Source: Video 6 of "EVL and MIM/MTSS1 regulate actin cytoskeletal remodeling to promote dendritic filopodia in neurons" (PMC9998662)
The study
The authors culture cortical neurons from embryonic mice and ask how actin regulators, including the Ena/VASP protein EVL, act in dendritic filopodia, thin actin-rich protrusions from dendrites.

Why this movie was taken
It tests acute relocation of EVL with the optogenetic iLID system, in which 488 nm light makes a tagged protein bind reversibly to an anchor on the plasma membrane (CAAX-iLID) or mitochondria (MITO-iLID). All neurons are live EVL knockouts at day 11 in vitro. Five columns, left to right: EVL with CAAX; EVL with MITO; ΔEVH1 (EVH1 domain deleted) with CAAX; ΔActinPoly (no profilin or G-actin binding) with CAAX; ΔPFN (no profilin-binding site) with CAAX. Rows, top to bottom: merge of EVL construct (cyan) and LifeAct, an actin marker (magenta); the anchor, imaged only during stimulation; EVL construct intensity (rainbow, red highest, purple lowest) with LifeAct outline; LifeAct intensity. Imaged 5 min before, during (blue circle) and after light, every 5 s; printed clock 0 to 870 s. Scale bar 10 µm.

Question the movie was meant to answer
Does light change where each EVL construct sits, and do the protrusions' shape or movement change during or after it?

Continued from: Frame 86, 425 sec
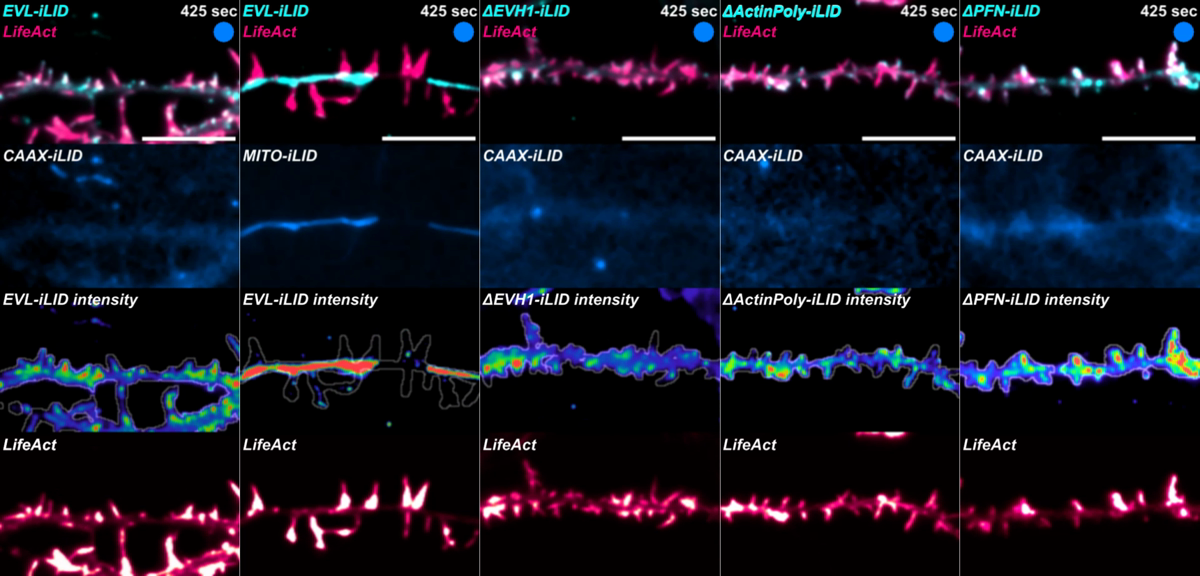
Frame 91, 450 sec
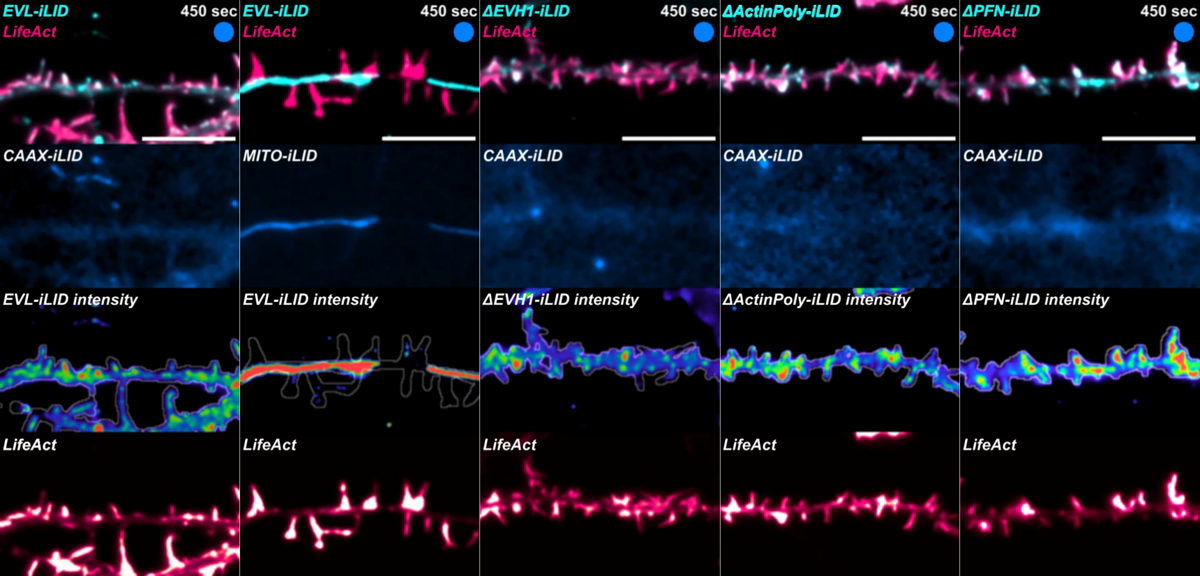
EVL-depleted protrusions stay capable of remodelling while mitochondria hold nearly all the resolvable EVL. In the MITO neuron, the pair beside the anchor-free gap merges at its base into one broad, actin-rich wedge by 450 s, leaving shorter slender ends above it. Filaments are therefore probably redistributed rather than lost outright. With EVL withdrawn, capping and branching by other factors could favour a wide network over separate bundles, but that is a guess from one pair. The bent protrusion keeps its form.

The thin protrusion that recently rose from the ΔEVH1 shaft leans over to lie along it by about 440 s, probably by pivoting at its base, while a new spike extends below the shaft and the older long filopodium persists. Signal at the outer margin of the CAAX dendrites has risen relative to their core for every construct, which supports membrane capture even though no thin edge resolves. Movement stays raised in wild-type EVL and ΔEVH1, whereas ΔActinPoly remains at its dark level.

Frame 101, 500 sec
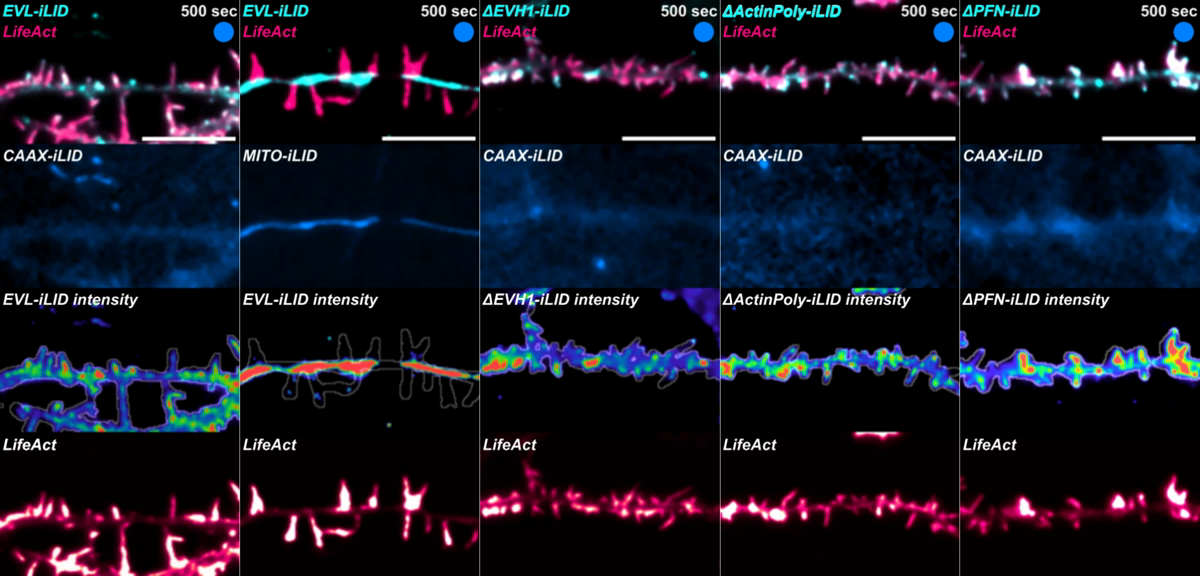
The EVL-loaded mitochondria rearrange within the MITO dendrite: the near end of the second stretch advances about 2.5 µm into the anchor-free gap, mostly after 465 s, and reaches the base of the protrusion pair beside it. EVL and the anchor advance together, so captured EVL probably rides on the organelle, driven by microtubule motors or by stretching. From about 475 s the longer mitochondrion's EVL band is interrupted near its outer end, with the anchor dimmed there, as constriction, separation or tilt would produce.

The protrusions stay actin-rich, with only trace EVL specks near the bent one. The pair keeps its broad actin wedge, with two short prongs on top.

Under CAAX, wild-type EVL builds a row of slender protrusions: several lengthen between about 485 and 500 s, with EVL along them and at tips. ΔEVH1 spikes keep extending and swinging. ΔPFN reaches about six times its dark signal and fills its protrusions, yet they mostly keep their length. Membrane-held EVL thus seems to promote growth best when its actin-assembly sites are intact.

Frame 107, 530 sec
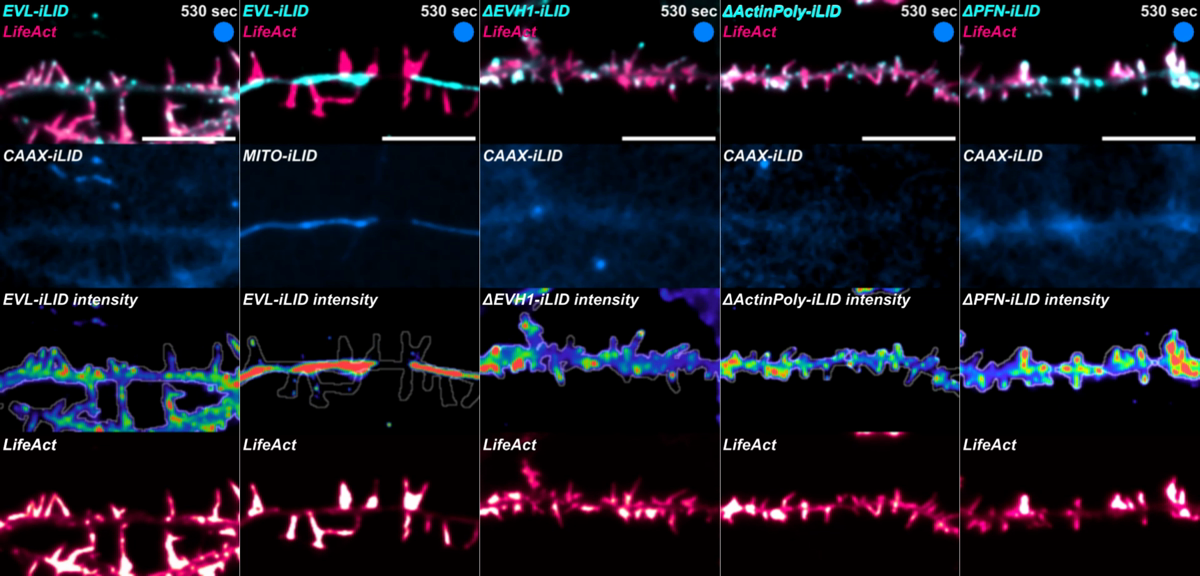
The mitochondrion that had advanced into the anchor-free gap now pulls back. In the MITO neuron, the near end of the second stretch withdraws roughly 1 µm from the base of the protrusion pair, and EVL and the anchor retreat together. Captured EVL therefore follows the organelle in both directions, probably through bidirectional motor transport or recoil. The interruption in the longer mitochondrion's EVL band remains. The nearby protrusions stay actin-rich and roughly constant in length, with only trace EVL.

Under CAAX, wild-type filopodia grow further: several now stand 1–3 µm above the shaft, EVL dots some of their tips, and neighbouring ones lean together. In the ΔEVH1 neuron, the mutant forms a punctum in a protrusion below the shaft by about 515 s that persists to 530 s, and another near the end of a thin upward protrusion by 525 s. The EVH1 domain is thus not essential for entering protrusions once light bypasses it. ΔPFN holds a steady high level although individual foci flicker, as expected if capture has reached balance. ΔActinPoly stays recruited but no more mobile than in the dark.

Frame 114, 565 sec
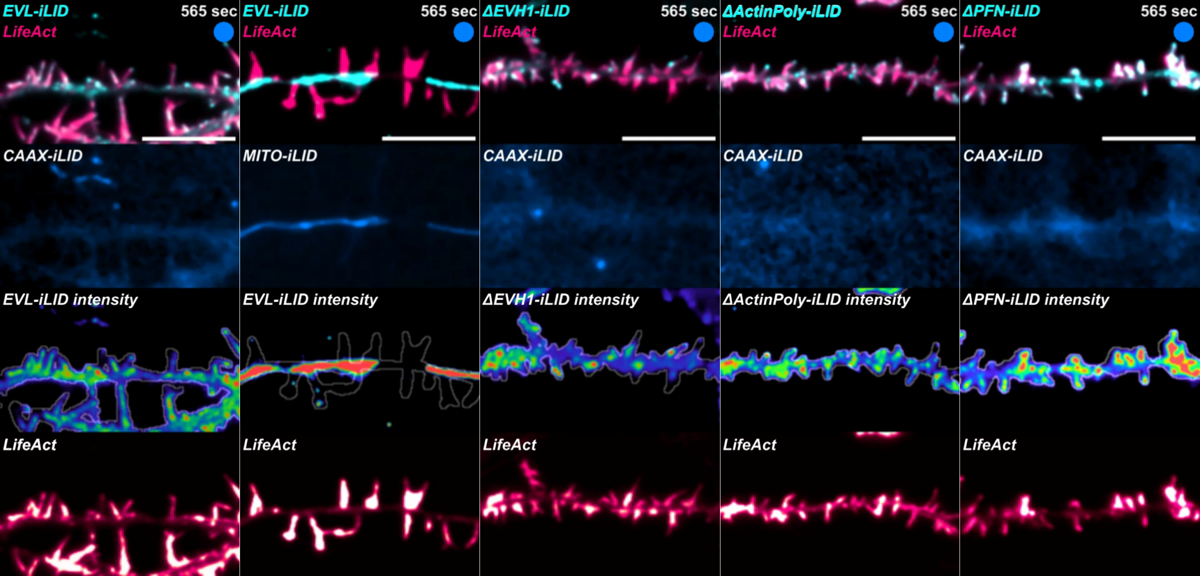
The second mitochondrial stretch makes one more short advance with its EVL load, then withdraws about 2.5 µm to near where it began, and may pass a small piece to its neighbour. In the MITO neuron, its near end reaches forward again at about 540 s; a thin EVL segment separates from it by 555 s, and at 560 s a faint extension of the longer mitochondrion reaches into the gap. Fission followed by fusion is possible, as is a thin tether retracting. The protrusions still hold their actin with only trace EVL.

In the ΔEVH1 neuron, a protrusion already present below the shaft sends out a slender extension by about 540 s, with a mutant punctum at its tip at 555–560 s, and is a short stub by 565 s. So sudden a change probably combines pivoting with growth and retraction, and it supports tip localisation without EVH1.

Wild-type filopodia under CAAX remain long and restless, and a V-shaped pair opens from one site. Their outlines now shift about half as much again over 15 s as in the dark. ΔActinPoly shows no such increase despite comparable recruitment.

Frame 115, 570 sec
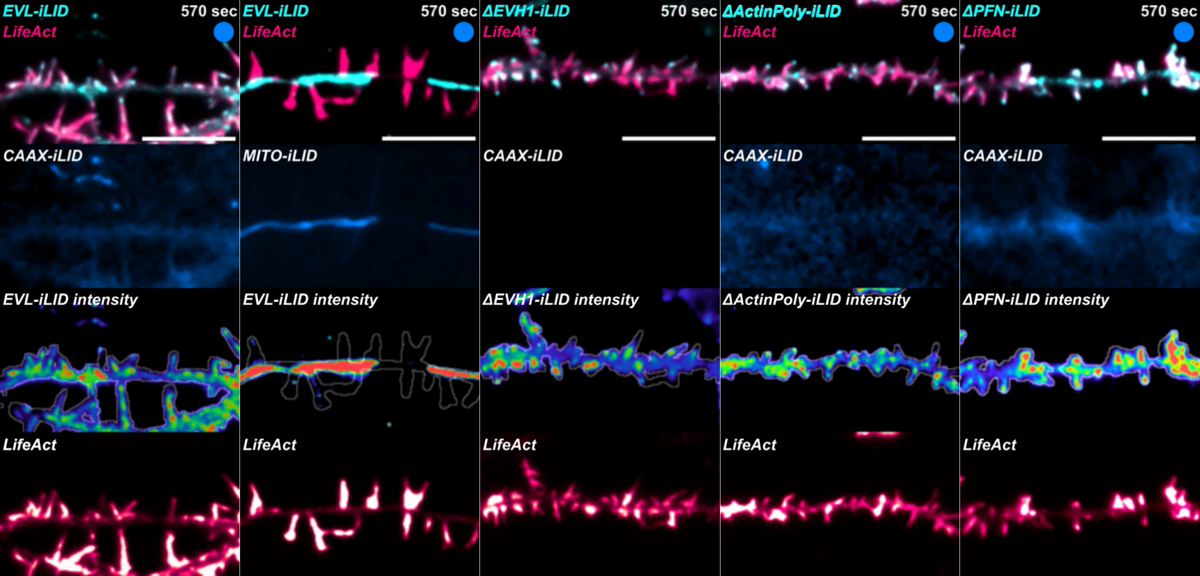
The ΔEVH1 neuron is the first to leave the light: its anchor is no longer imaged and its stimulation mark is gone, while the other four neurons remain illuminated. In HeLa cells, iLID release from the membrane has a half-time near 20 s [PMC10393062], so membrane-held ΔEVH1 should leave gradually. Five seconds in, the mutant keeps about four times its dark signal, with its shaft and protrusion puncta flickering as before, and the dendrite keeps its slender spikes. That is too early to show reversal.

Beneath that shaft, a thin actin-filled arm about 4 µm long now runs from the downward stub alongside the dendrite toward a neighbouring protrusion, with a faint mutant punctum near its far end. Appearing within 5 s, the protrusion probably swung back into focus rather than grew. If it is the same protrusion as before, the stub at 565 s was not a true retraction.

In the MITO neuron, EVL stays on both mitochondrial stretches and the gap between them holds, with protrusions still actin-rich. Wild-type filopodia under CAAX keep moving, still in the light.

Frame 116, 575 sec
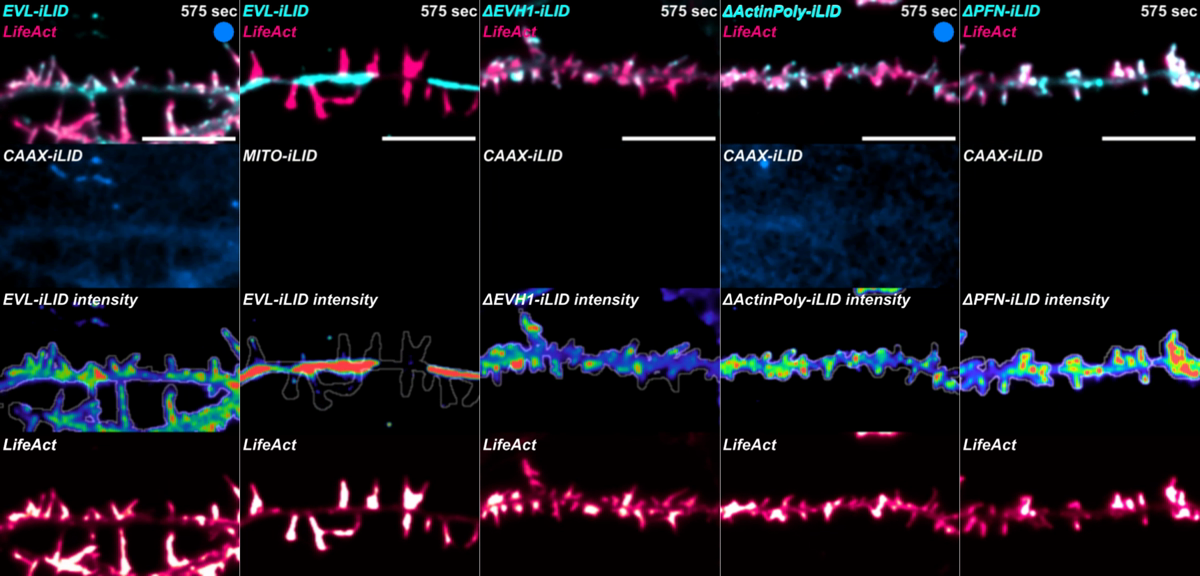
Mitochondria still hold their captured EVL 5 s after the light ends in the MITO neuron, as expected because iLID returns to its closed, non-binding state only over tens of seconds in other systems. Although the anchor is no longer imaged, EVL keeps the two-band pattern it had in the light, with the gap between them still open, and protrusions regain no clear signal. They remain actin-rich with the same shapes, so recovery will start from intact protrusions carrying almost no EVL. Saturated signal on the mitochondria could hide a small early release.

Light also ends in the ΔPFN neuron, where the mutant stays in its protrusions and shaft. One protrusion focus weakens slightly while shaft puncta rearrange, no more than they did in light. ΔEVH1, 5 s further into darkness, becomes brighter in its long filopodium, but this too is within its usual fluctuation. Wild-type EVL under CAAX and ΔActinPoly remain illuminated, without coordinated change.

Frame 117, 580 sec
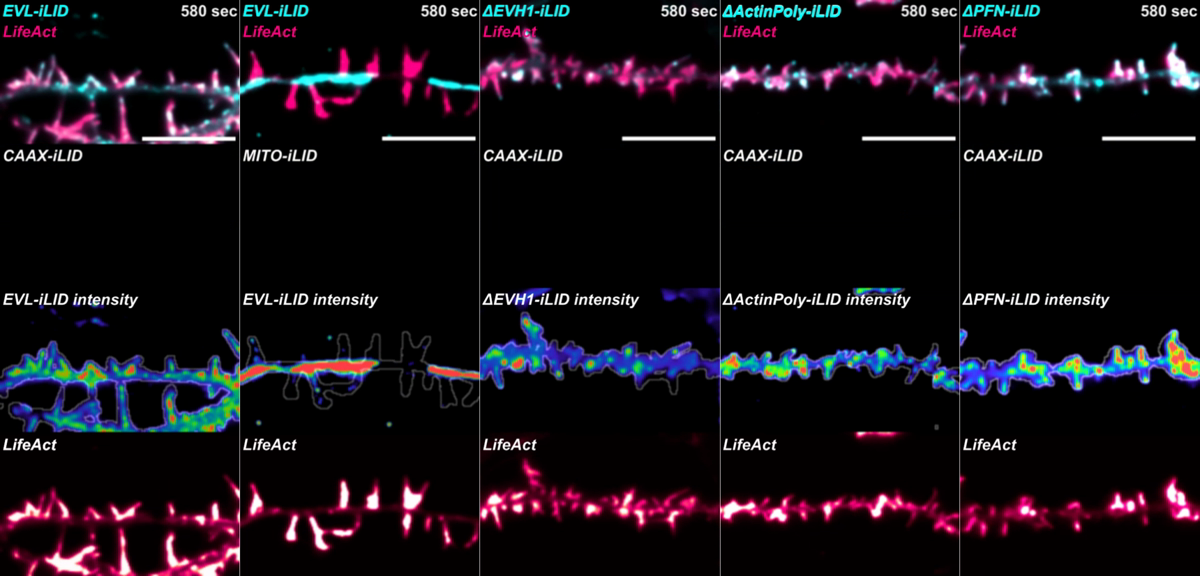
All five neurons are now in the dark, with the light just off for wild-type EVL under CAAX and ΔActinPoly, and no construct has yet clearly moved back. In the MITO neuron, 10 s at most into darkness, EVL still loads both mitochondrial stretches heavily. Only trace specks lie near the bent protrusion, as they did in the light, so most bound EVL has probably not yet been released, or is being recaptured before it can spread.

Under CAAX, wild-type EVL, ΔActinPoly and ΔPFN stay close to their light plateaus, several times their dark level, which fits slow iLID closing and would not be expected of signal spilling from the light channel. ΔEVH1, longest in darkness, has dipped slightly, still within its fluctuation in the light. In the ΔActinPoly neuron, the mutant brightens near one end of the dendrite while a punctum between other protrusions dims, the exchange it showed throughout. LifeAct-filled protrusions hold their shapes, and the slender filopodia of wild-type EVL and ΔEVH1 persist, so the end of light causes no immediate actin response.

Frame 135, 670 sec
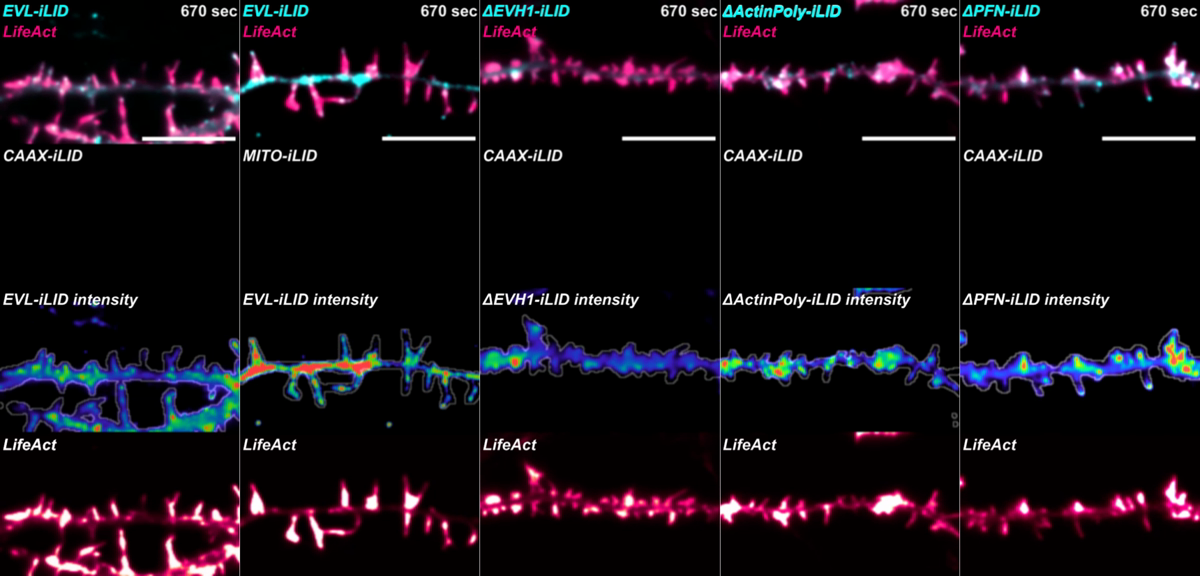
Mitochondria now release EVL and the protrusions refill, so the light-driven capture is reversible. In the MITO neuron, faint EVL appears in the protrusion pair by 595 s, spreads to other protrusions by 625 s, and forms distinct foci near several ends by 655–670 s. The second mitochondrial stretch loses its continuous strong band, while the longer one stays heavily loaded. Freed EVL probably diffuses out and rebinds filaments or tips. LifeAct-filled protrusions largely keep their shapes, so EVL returns to existing bundles.

Under CAAX, signal falls in every neuron, halfway within about 40–75 s for ΔPFN, wild-type EVL and ΔEVH1 and more slowly for ΔActinPoly, while LifeAct does not fall with it: membrane release. In the ΔEVH1 neuron, movement drops back nearly to its dark rate and the spikes give way to rounded knobs. Wild-type movement eases more slowly and its filopodia persist. ΔActinPoly builds another thick, mutant-enriched actin patch from about 605 s, resembling its earlier dark-phase one. ΔPFN's protrusion beneath the dendrite keeps lengthening, with mutant bright at its tip.

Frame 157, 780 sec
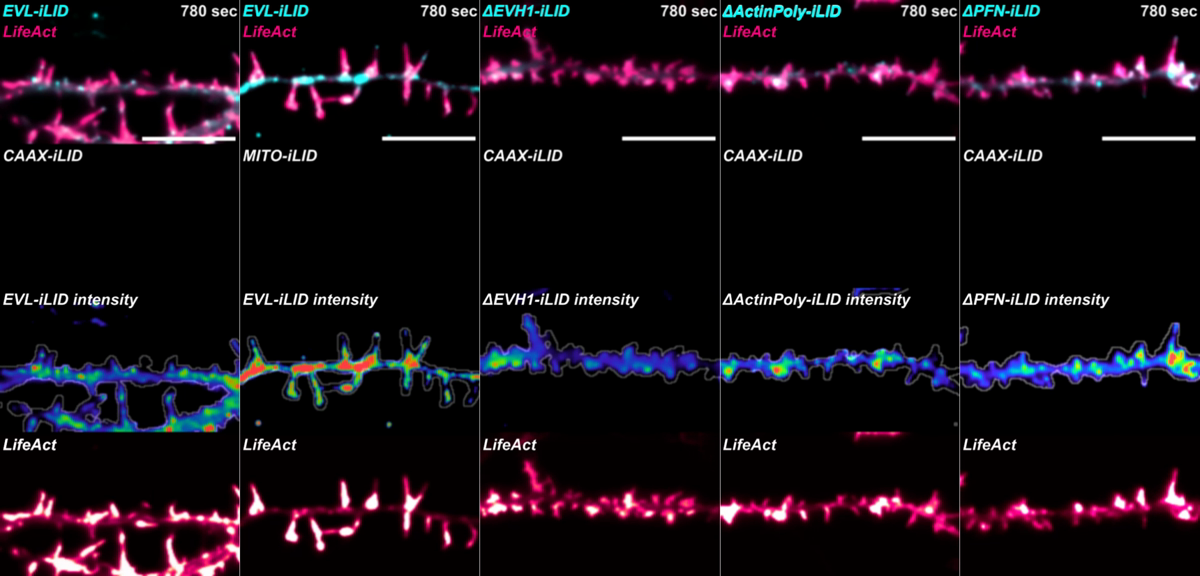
EVL keeps moving from mitochondria back into the protrusions. In the MITO neuron, the continuous band along the longer mitochondrion breaks into separate bright stretches, while EVL strengthens in the bent protrusion, its neighbours and those beyond the former gap, exceeding its level just before light. A strong focus builds at the base of the protrusion pair, where the actin wedge persists; it is probably actin-bound EVL, though a remnant on the second mitochondrion is possible. Recovery over minutes outlasts the expected relaxation of iLID, so recapture on crowded mitochondria and rebinding to actin probably slow it. LifeAct-filled protrusions do not lengthen generally as EVL returns.

ΔActinPoly's thick actin patch peaks around 690–705 s, then breaks into smaller pieces by 780 s, while a mutant focus remains. This repeats the dark-baseline cycle, supporting spontaneous remodelling rather than a light after-effect. ΔPFN loses its strongest central foci although LifeAct stays bright there, and the thin protrusion beneath shortens. Wild-type EVL, ΔEVH1 and ΔPFN keep declining slowly but remain above their dark levels, and the ΔEVH1 dendrite keeps its rounded, slower protrusions.

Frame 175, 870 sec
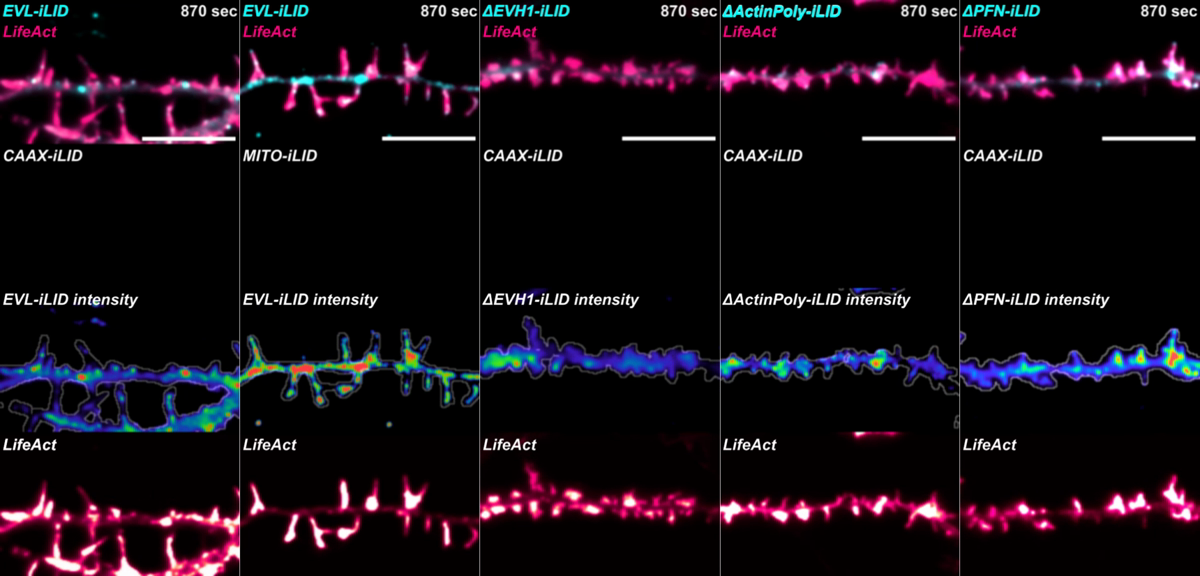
With mitochondrial release nearly settled, EVL is again shared between organelle and protrusions. In the MITO neuron, it keeps distinct foci in the bent protrusion, its neighbours and those beyond the former gap, while strong shaft stretches persist, as they did before light. This supports weak dark-state binding or clustering. LifeAct-filled protrusions hold their general lengths, so losing and regaining EVL over minutes causes no collapse or regrowth, though the pair keeps the wedge it formed during light and movement remains somewhat below its baseline.

Under CAAX, ΔEVH1 has lost most of its light-driven signal and its protrusions are knob-like again, as before light. Wild-type EVL and ΔPFN still stand above their dark levels. In the wild-type neuron, a thin, slanted filopodium several micrometres long becomes visible by about 840 s and persists, with little EVL along it, while shaft foci strengthen; appearing over four minutes after light, it is probably spontaneous growth or pivoting into focus.

ΔActinPoly thickens actin near the far end after about 810 s with little mutant enrichment, so these patches can form without concentrating it. ΔPFN foci fluctuate, and ΔEVH1's long filopodium fades, perhaps by thinning or tilting.

